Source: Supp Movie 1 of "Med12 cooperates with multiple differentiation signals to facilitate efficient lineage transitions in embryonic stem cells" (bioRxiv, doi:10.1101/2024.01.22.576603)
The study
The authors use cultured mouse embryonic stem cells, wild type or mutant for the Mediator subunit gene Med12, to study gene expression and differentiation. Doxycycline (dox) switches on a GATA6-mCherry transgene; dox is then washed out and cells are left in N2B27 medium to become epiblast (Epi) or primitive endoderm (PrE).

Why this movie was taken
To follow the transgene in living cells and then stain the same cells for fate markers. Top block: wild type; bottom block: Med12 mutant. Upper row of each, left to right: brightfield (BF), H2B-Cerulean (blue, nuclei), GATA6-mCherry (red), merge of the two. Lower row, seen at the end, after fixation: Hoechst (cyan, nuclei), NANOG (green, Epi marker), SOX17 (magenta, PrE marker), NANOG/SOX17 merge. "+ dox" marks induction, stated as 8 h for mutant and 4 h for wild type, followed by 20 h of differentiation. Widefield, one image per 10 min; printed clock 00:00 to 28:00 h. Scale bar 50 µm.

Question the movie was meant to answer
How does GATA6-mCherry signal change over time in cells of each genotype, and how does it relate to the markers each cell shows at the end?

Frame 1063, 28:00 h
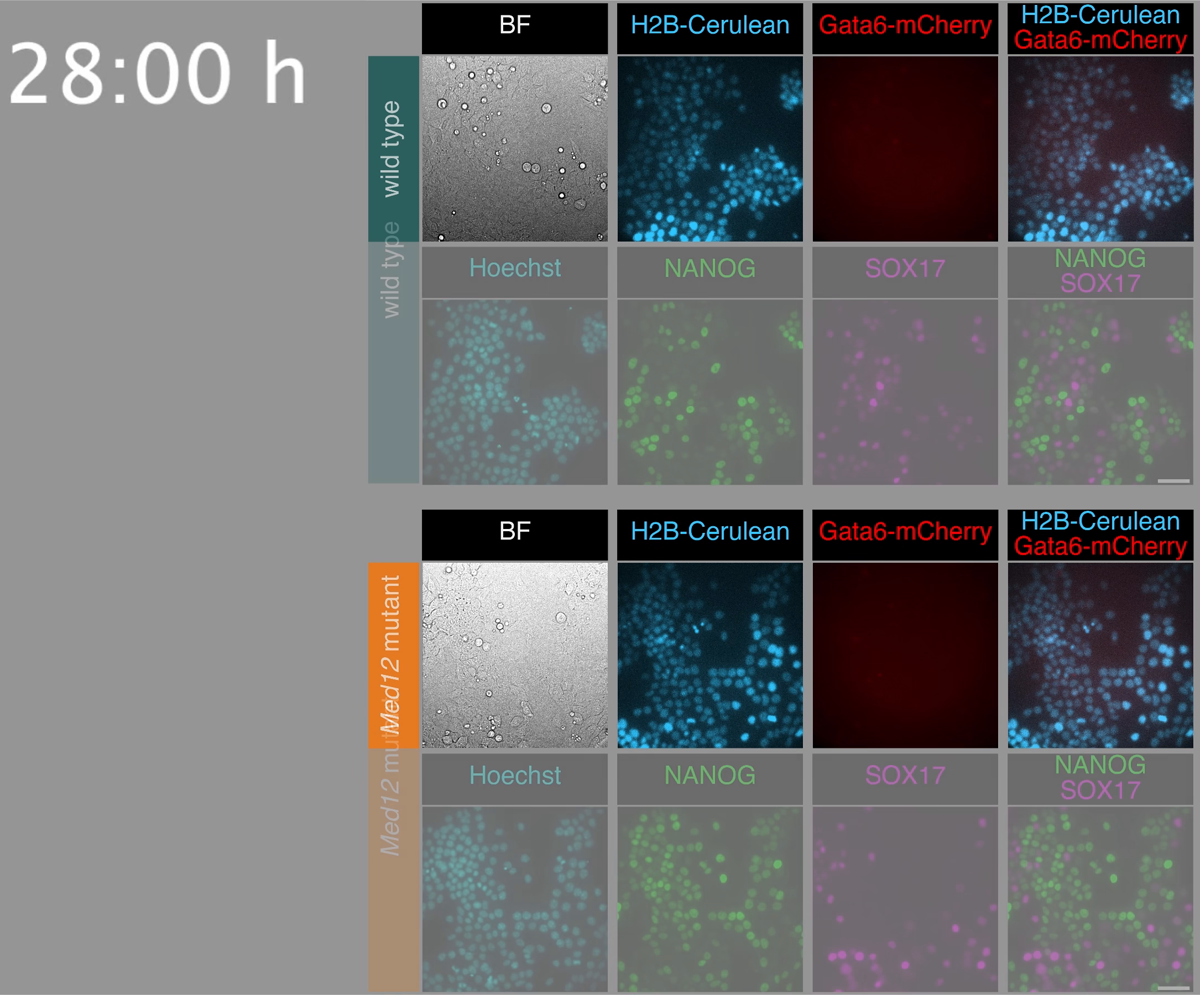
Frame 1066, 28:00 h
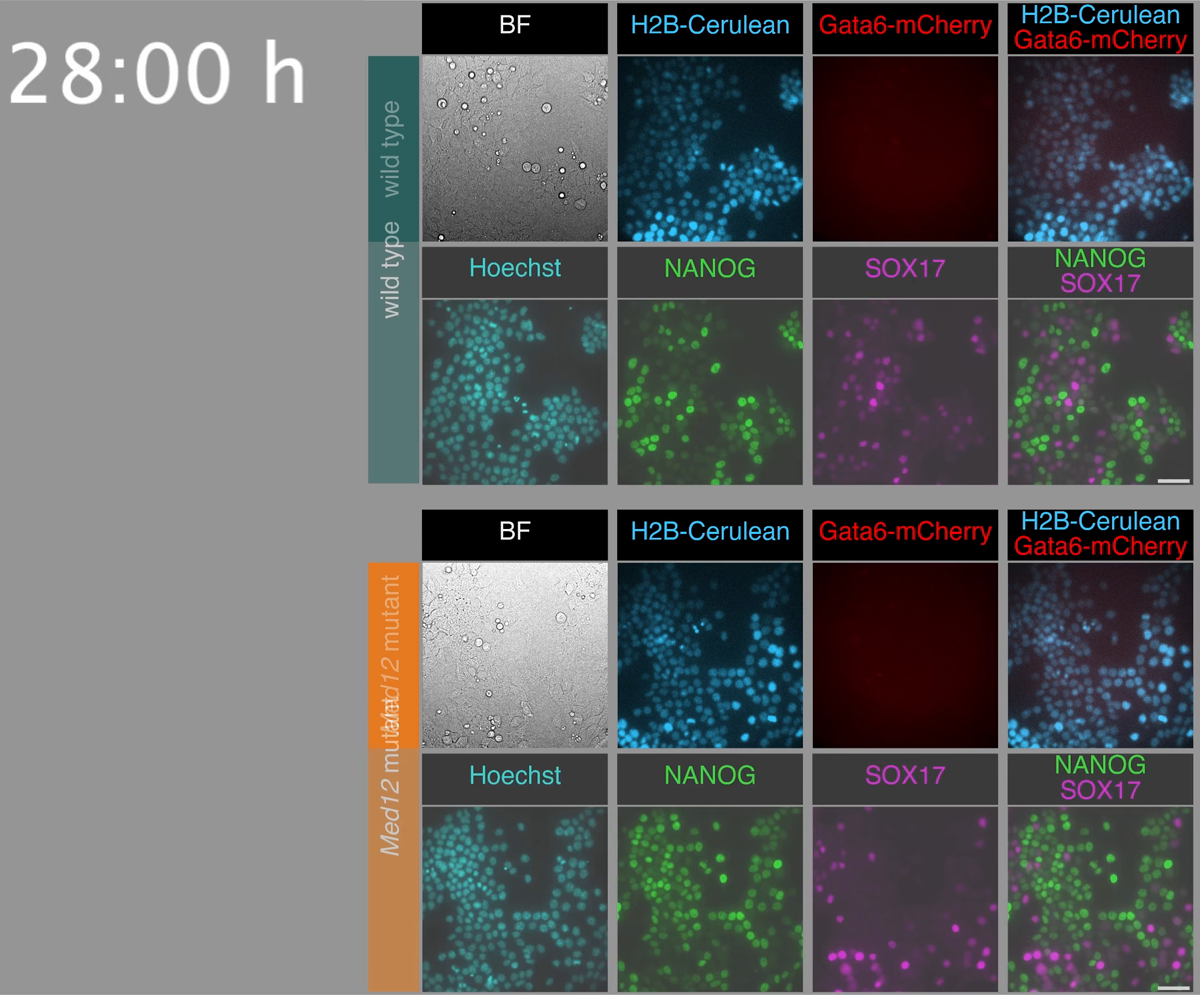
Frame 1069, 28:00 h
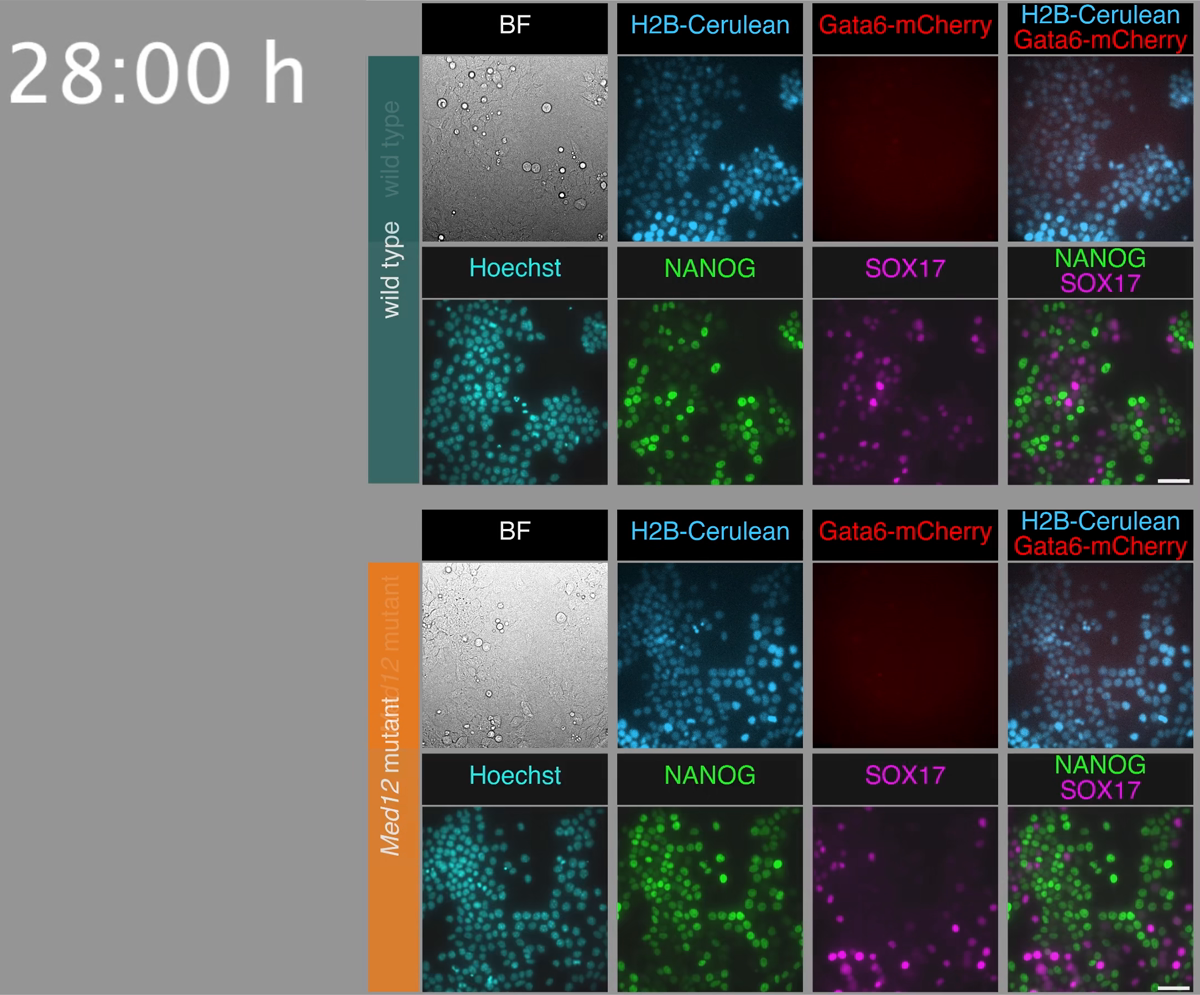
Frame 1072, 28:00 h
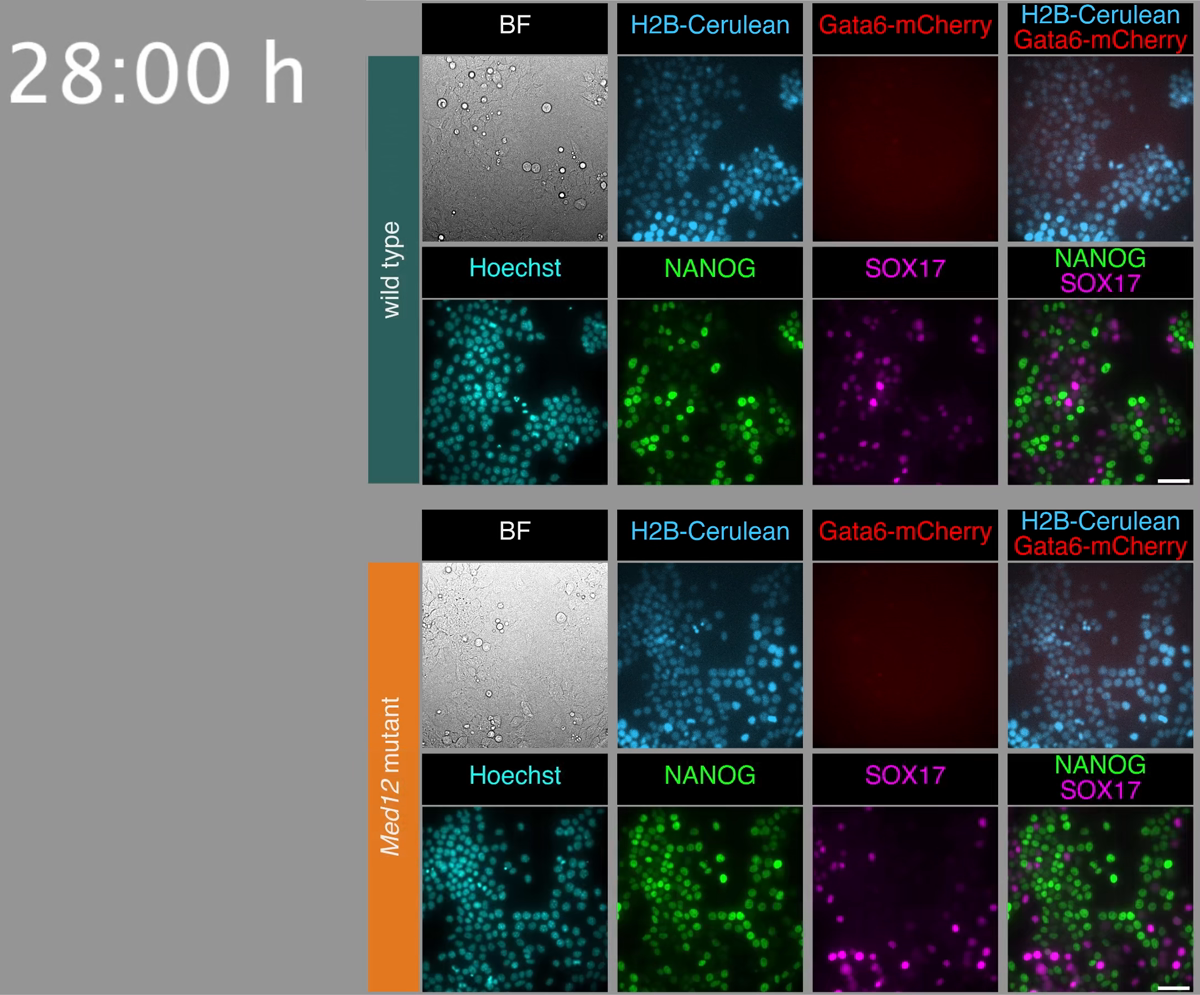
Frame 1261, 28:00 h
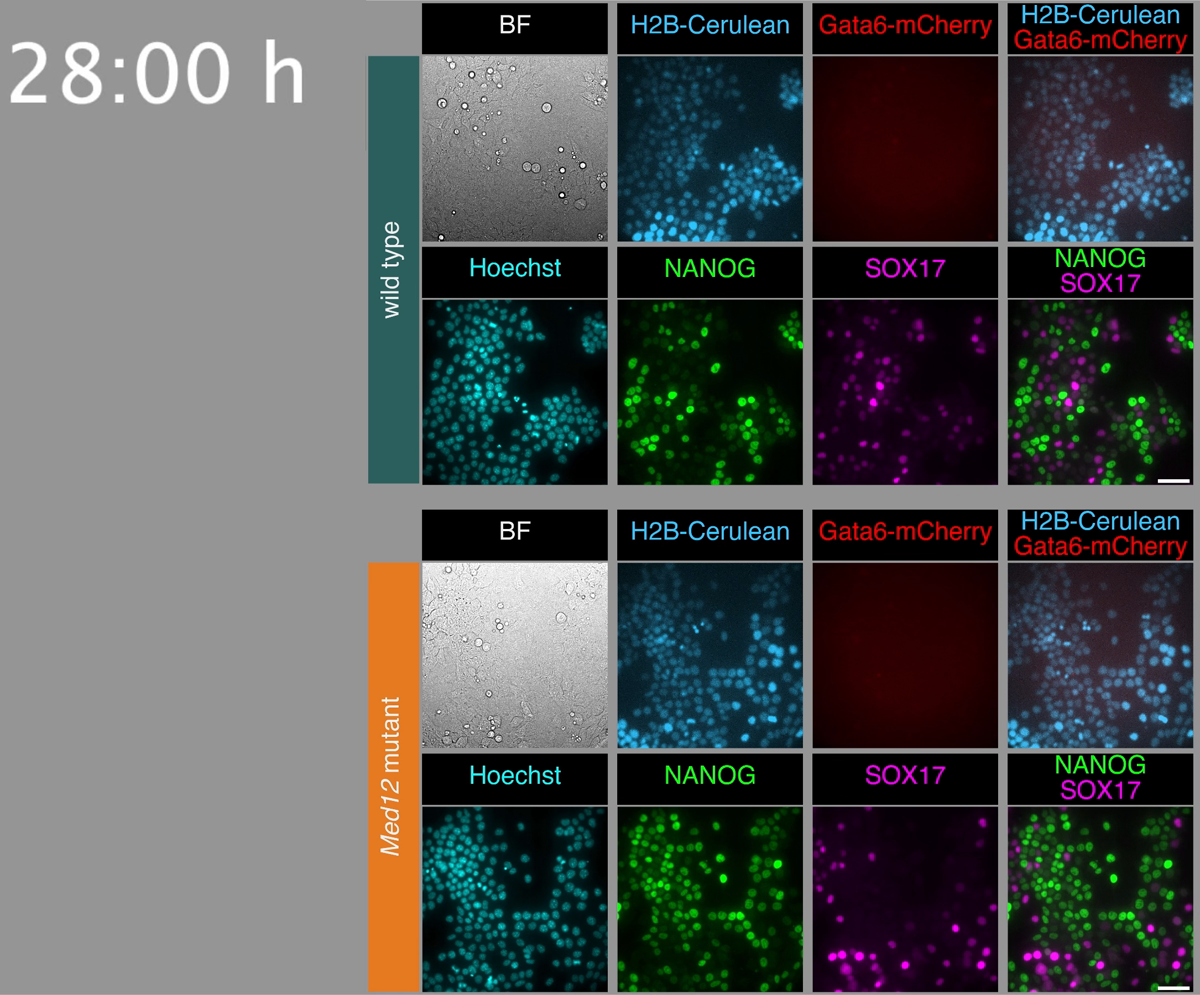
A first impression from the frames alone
SOX17 is graded in wild type but mostly strong or absent in the mutant. Seen: many wild-type SOX17-positive nuclei are dim, with a few strong; mutant positives are fewer but more often strong. A smaller GATA6 input alone would be expected to give fewer and also weaker responders, so fewer but stronger is unusual. Inference: MED12 may help cells enter or linger in a low-SOX17 intermediate, so that in the mutant only cells past a high threshold are seen. Alternatively, the mutant's longer induction gave early responders more time to mature, or dim wild-type cells are losing SOX17.

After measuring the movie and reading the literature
Mutant endoderm-like cells look brighter, not more switch-like
In the only stained field per genotype, 41 SOX17-positive stem cells lacking Med12 look about 1.6 times brighter than 55 normal ones, but the spread has no detectably different shape, the difference depends on one corner of the field, and image contrast or the mutant's earlier induction could explain it.

What cannot be settled comes first: there is one stained field per genotype, display-scaled, with unequal induction, so no claim about Med12 mutants in general can be made.

The first reader saw graded SOX17 in wild type and strong-or-absent SOX17 in the mutant, and proposed that MED12 lets cells linger in a low-SOX17 intermediate.

Seen: 55 of 189 wild-type and 41 of 201 mutant nuclei exceed 20 units after local background subtraction, with medians 42.5 and 67.3 (p=0.008). Dim cells are 40 of 64 wild-type positives but 14 of 44 mutant ones. A second detection method agrees.

Not shown: a change from graded to all-or-none. The coefficient of variation is the same and median-normalised distributions cannot be told apart. This test is weak: it finds complete loss of dim cells about half the time and partial loss almost never. Two results lean the other way: wild type has more nuclei low for both markers (21 vs 2), and SOX17 opposes NANOG among positives only in the mutant.

The shift itself is fragile. It loses significance without the lower-left quadrant or without the bottom strip of both fields, though its direction holds, and it varies with threshold if background is not subtracted. Gain is unresolved: scaling wild type by 1.5 to 1.75 reproduces the mutant distribution and mutant backgrounds are higher, but negative nuclei are equal.

An ordinary biological cause is available. Mutant mCherry reaches half-maximum 2.6 h earlier (Fig 4 Supp 1F), so responders may have had longer to accumulate SOX17; that link is inferred. Mean mutant exposure over time is lower, but the brightest tenth is about equal to wild type once the printed label is masked, so weak input is not a safe assumption for the responders. Nor need fewer responders be weaker: in PMC4689219 partial MEK inhibition cuts responder number without lowering GATA6 per cell, and intermediates vanish or revert.

The source paper reports fewer PrE cells in the mutant, mainly ascribed to lower transgene expression. It does not plot SOX17 level among positive cells by genotype. Its matched-dox stills show bright and dim nuclei in both genotypes, judged by eye.

Verdict: a brightness difference in one field, partly confirmed; a MED12-dependent intermediate is not supported. The authors' matched-dox tilescans, re-measured per nucleus across three replicates, would decide.

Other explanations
1. MED12 lets cells enter or linger in a low-SOX17 intermediate (first reader), about 8%. For: dim cells are 40/189 of all nuclei in wild type vs 14/201 in mutant. Against: CV and scale-free shape unchanged (weak test), dependence on one quadrant, unequal dox; authors find gene changes shared across states, not module-specific. 2. Stronger GATA6 exposure in mutant responders, about 12%. Corrected: after masking the '+ dox' label, time-integrated mCherry is lower in mutant by mean (457 vs 600) and median (340 vs 570) but about equal for p90 (1081 vs 1029), so a strong minority in the mutant may have had as much input; my earlier p90 figures were label-contaminated. Against: the bottom strip, holding 21 of 41 mutant positives, had equal integrals in the two genotypes (454 vs 448) and a lower mutant peak (45 vs 98), though cells enter it later. Display mCherry saturates (up to 150 and 113 pixels), and per-cell linkage was not done. 3. Dim wild-type cells in transit or reverting, about 12%: precedent in PMC4689219; untestable at one fixed time. 4. Focus, staining depth or density, about 3%: SOX17 in positives does not correlate with local density or nuclear area; focus untested.

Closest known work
Nearest: PMC4689219 (opened, passages). Same: transient GATA pulse, bimodal PrE read-out; intermediates disappear with time and some revert; pulse length tunes the fraction; partial MEK inhibition lowers the fraction but not GATA6 level per differentiated cell, so fewer responders need not be weaker. Differs: GATA4 input, Gata6/GATA6 read-out, no Med12. PMC12079664 (opened, passages; published source): same assay, fewer PrE cells, no per-cell SOX17 comparison in the passages read. PMC8602943 (opened, passages): induction time titrated, robust proportions; SOX17 exclusive with NANOG at 40 h; no Med12. PMC12820075: listing only. Left as new: only an unreplicated brightness difference in SOX17-positive Med12 mutant cells.

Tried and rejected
Density and nuclear area as drivers: no correlation in either genotype. NANOG: within positives, SOX17 falls with NANOG in the mutant (rho -0.42, p=0.006) but not wild type (-0.13, p=0.36); this weakly favours a cleaner separation in the mutant and goes against my reading. SOX17-low, NANOG-low nuclei: 21 of 189 wild type vs 2 of 201 mutant, also consistent with more undecided cells in wild type, though thresholds are uncalibrated. First bottom-strip test removed it from the mutant only; repeated symmetrically. First mCherry integrals included the printed '+ dox' label; replaced. Single versus merged panels agree within genotype (slopes 0.96, 0.98), which cannot test scaling between genotypes. Tracking from mCherry to SOX17 not attempted; by eye, the bottom of the mutant field fills during the movie, partly from the frame edge. Figure pixels are not available to scripts, so stills were judged by eye.

